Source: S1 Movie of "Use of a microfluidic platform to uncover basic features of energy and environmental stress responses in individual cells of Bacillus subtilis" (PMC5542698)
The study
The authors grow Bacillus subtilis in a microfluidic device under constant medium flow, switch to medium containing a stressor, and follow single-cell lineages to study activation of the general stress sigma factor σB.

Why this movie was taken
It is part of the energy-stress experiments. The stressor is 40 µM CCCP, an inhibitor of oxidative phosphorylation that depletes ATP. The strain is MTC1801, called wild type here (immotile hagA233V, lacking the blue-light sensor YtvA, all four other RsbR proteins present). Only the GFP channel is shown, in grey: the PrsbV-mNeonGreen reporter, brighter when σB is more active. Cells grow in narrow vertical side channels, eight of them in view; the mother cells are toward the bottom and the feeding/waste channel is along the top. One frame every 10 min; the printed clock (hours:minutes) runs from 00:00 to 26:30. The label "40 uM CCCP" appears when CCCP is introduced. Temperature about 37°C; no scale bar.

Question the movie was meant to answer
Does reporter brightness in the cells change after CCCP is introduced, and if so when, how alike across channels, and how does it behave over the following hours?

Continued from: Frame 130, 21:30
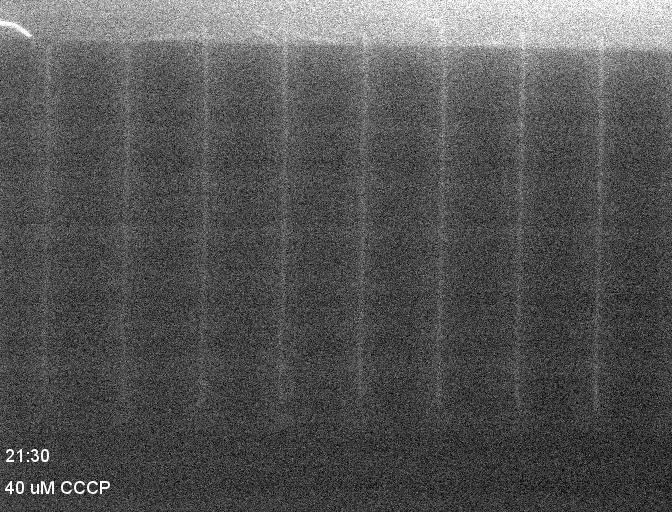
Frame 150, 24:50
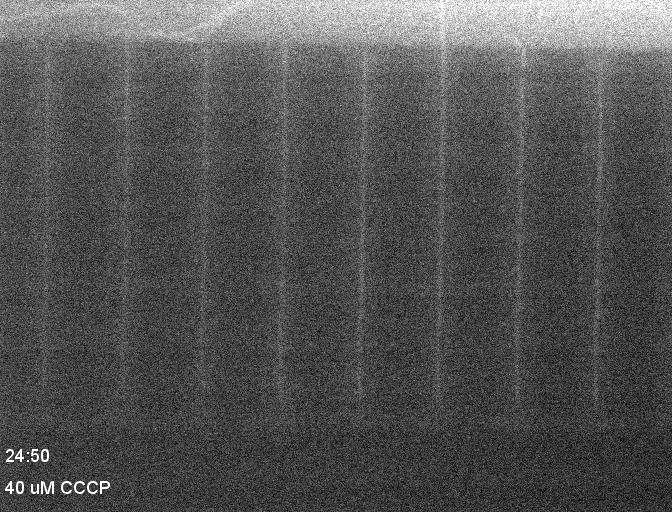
Most cells still hold σB in check 17.5 hours after CCCP arrived, and no rise in reporter is shared across the eight files. Isolated lineages still release it briefly. In the eighth file a short bright stretch lies near the closed end at 23:00, moves outward about 1.35-fold every ten minutes while brightening to a maximum at 23:30, then dims further out at 23:40. A weaker stretch in the fifth file moves in the same way between 22:20 and 22:30. These are probably small, unsynchronised pulses in growing cells, whose products are thinned and carried toward the mouth. Slight brightening in the fifth file's inner half at 24:50 and the eighth's outer part at 24:20 is too weak to call.

Growth continues at a doubling of about 23 minutes by that movement: chains trail from the mouths of the sixth and seventh files at 23:40, and the sixth file, cut back well inside its mouth at 24:40, extends into the feeding channel at 24:50. Low reporter with continued growth fits lasting adjustment to CCCP rather than shutdown of the cells.

The very bright strand beside the first mouth keeps its position and visible length until 22:50 and is gone by 23:00. Flow probably removed it, since switching off PrsbV would not erase stable mNeonGreen so quickly, though lysis is possible.

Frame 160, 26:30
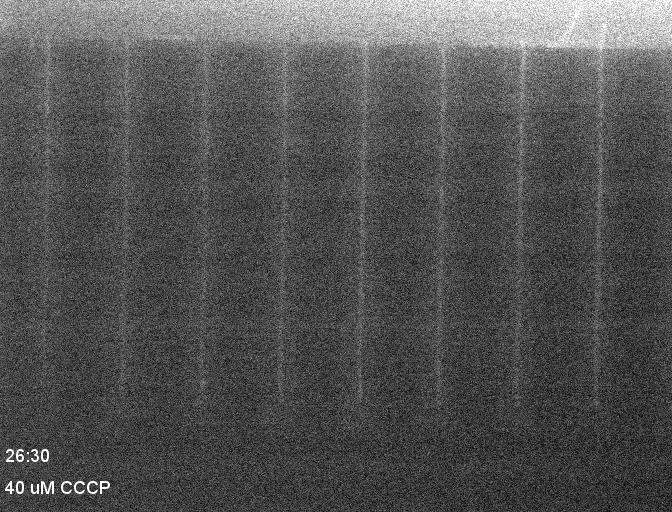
Most cells still hold σB in check when the movie ends, 19 hours after CCCP arrived. All eight files stay near background with no shared rise. The fifth file's outer part is slightly brighter at 25:20–25:40 and the eighth's from about 25:30, but too weakly to establish a pulse. The third file's closed-end spot is visible again from 25:40 in the same place. Growth probably continues: the eighth file stops short of its mouth at 25:20, reaches it by 25:40 and extends into the feeding channel at 26:30.

Over the whole movie, CCCP triggers one strong near-synchronous σB pulse, visible in every channel by 40 minutes, highest at an hour and uneven between cells, with a brief slowing of growth at its start. A weak second activation about 09:40–09:50 delays the return to baseline until about 11:00. Rare, local, unsynchronised brightenings follow, some in mother lineages that are then lost. The cells thus seem to sense a sudden energy drop, then adjust while CCCP persists, although ATP was not measured and small pulses could be hidden in noise.

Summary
In unstressed *B. subtilis*, RsbW holds σB inactive and keeps RsbV phosphorylated. Known energy-stress signalling through RsbQP dephosphorylates RsbV, which captures RsbW and frees σB to drive PrsbV (PMC7522486). All eight files of cells stay near background, doubling in roughly 20–22 minutes, until CCCP enters at 07:20. Reporter rises along every file by 08:00 and peaks about 08:20 at three times baseline, unevenly between cells. Growth slows as it rises (a doubling of nearly an hour at 08:00–08:10), then recovers to about 28 minutes by 08:20 and 22–24 minutes after 09:00, pushing responding progeny out of the mouths. Stable mNeonGreen is thinned by this growth while synthesis falls, but the decline halts at 09:30–09:50, a weak second activation, and baseline is regained about 11:00. It then lasts to 26:30, broken by weak local bursts carried outward by growth and by two strong responses in mother lineages that are then lost (eighth file 13:00–14:10, sixth file 14:40–15:20). Cells probably restored enough ATP, with newly made RsbW helping to recapture σB, but neither was measured.

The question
Brightness is unchanged through 07:40, slightly up in most files at 07:50, and rises in all eight channels at 08:00, 40 minutes after CCCP entry. Compare 00:00 with 08:20. Channels agree closely in timing, but cells differ in strength. The response is transient: a quarter of the peak rise remains at 09:30, is held to 09:50 by new synthesis in most files, and is gone by about 11:00, with no later shared rise. Later brightenings (fourth file 19:20–20:00; eighth file 23:00–23:40) are unsynchronised. In the matched vehicle movie, DMSO alone gives no shared rise, and cells lacking *rsbP* show nothing comparable even at 55 µM CCCP, so the shared pulse needs CCCP and RsbP. Local bursts also occur in the vehicle movie, so the late ones need not be caused by CCCP. Earlier single-cell work described energy stress as giving persistent unsynchronised pulses (PMC10431680); here one strong synchronous pulse dominates. Noise and focus could hide small pulses.

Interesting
1. Growth dips as σB is released and recovers while reporter is still high (08:00–08:30), so σB activation need not mean growth arrest; glycolysis may supply the ATP. I am fairly sure of the dip, less of its cause. Test with an ATP sensor, a membrane-potential dye and non-fermentable medium.

2. The weak second activation (09:40–09:50) may be a damped echo of the first pulse: at 55 µM CCCP the matched movie shows three strong shared pulses. Negative feedback through new RsbW, or repeated dips in ATP, could produce it. The halt in decline is clear, the mechanism a guess. Test by varying CCCP finely and uncoupling *rsbW* from σB control.

3. Bright stretches end sharply against dim neighbours (fourth, fifth and seventh files, 08:10–08:20). Sisters may inherit similar RsbW:RsbV ratios or energy states. The contrast is clear, the inheritance a guess. Test with a constitutive second reporter, comparing sisters with unrelated neighbours.

4. Mother lineages in the eighth and sixth files brighten, then vanish within ten to twenty minutes, leaving empty closed ends, too fast for dilution; the sixth file's closed end also emptied during the main pulse (08:40). σB may mark failing cells, but the fourth file lost its inner cells at 04:50, before CCCP and without brightening. Few cases give low confidence. Test with phase contrast and propidium iodide, scoring many mother cells with and without CCCP, and in a *sigB* mutant carrying a σB-independent reporter.

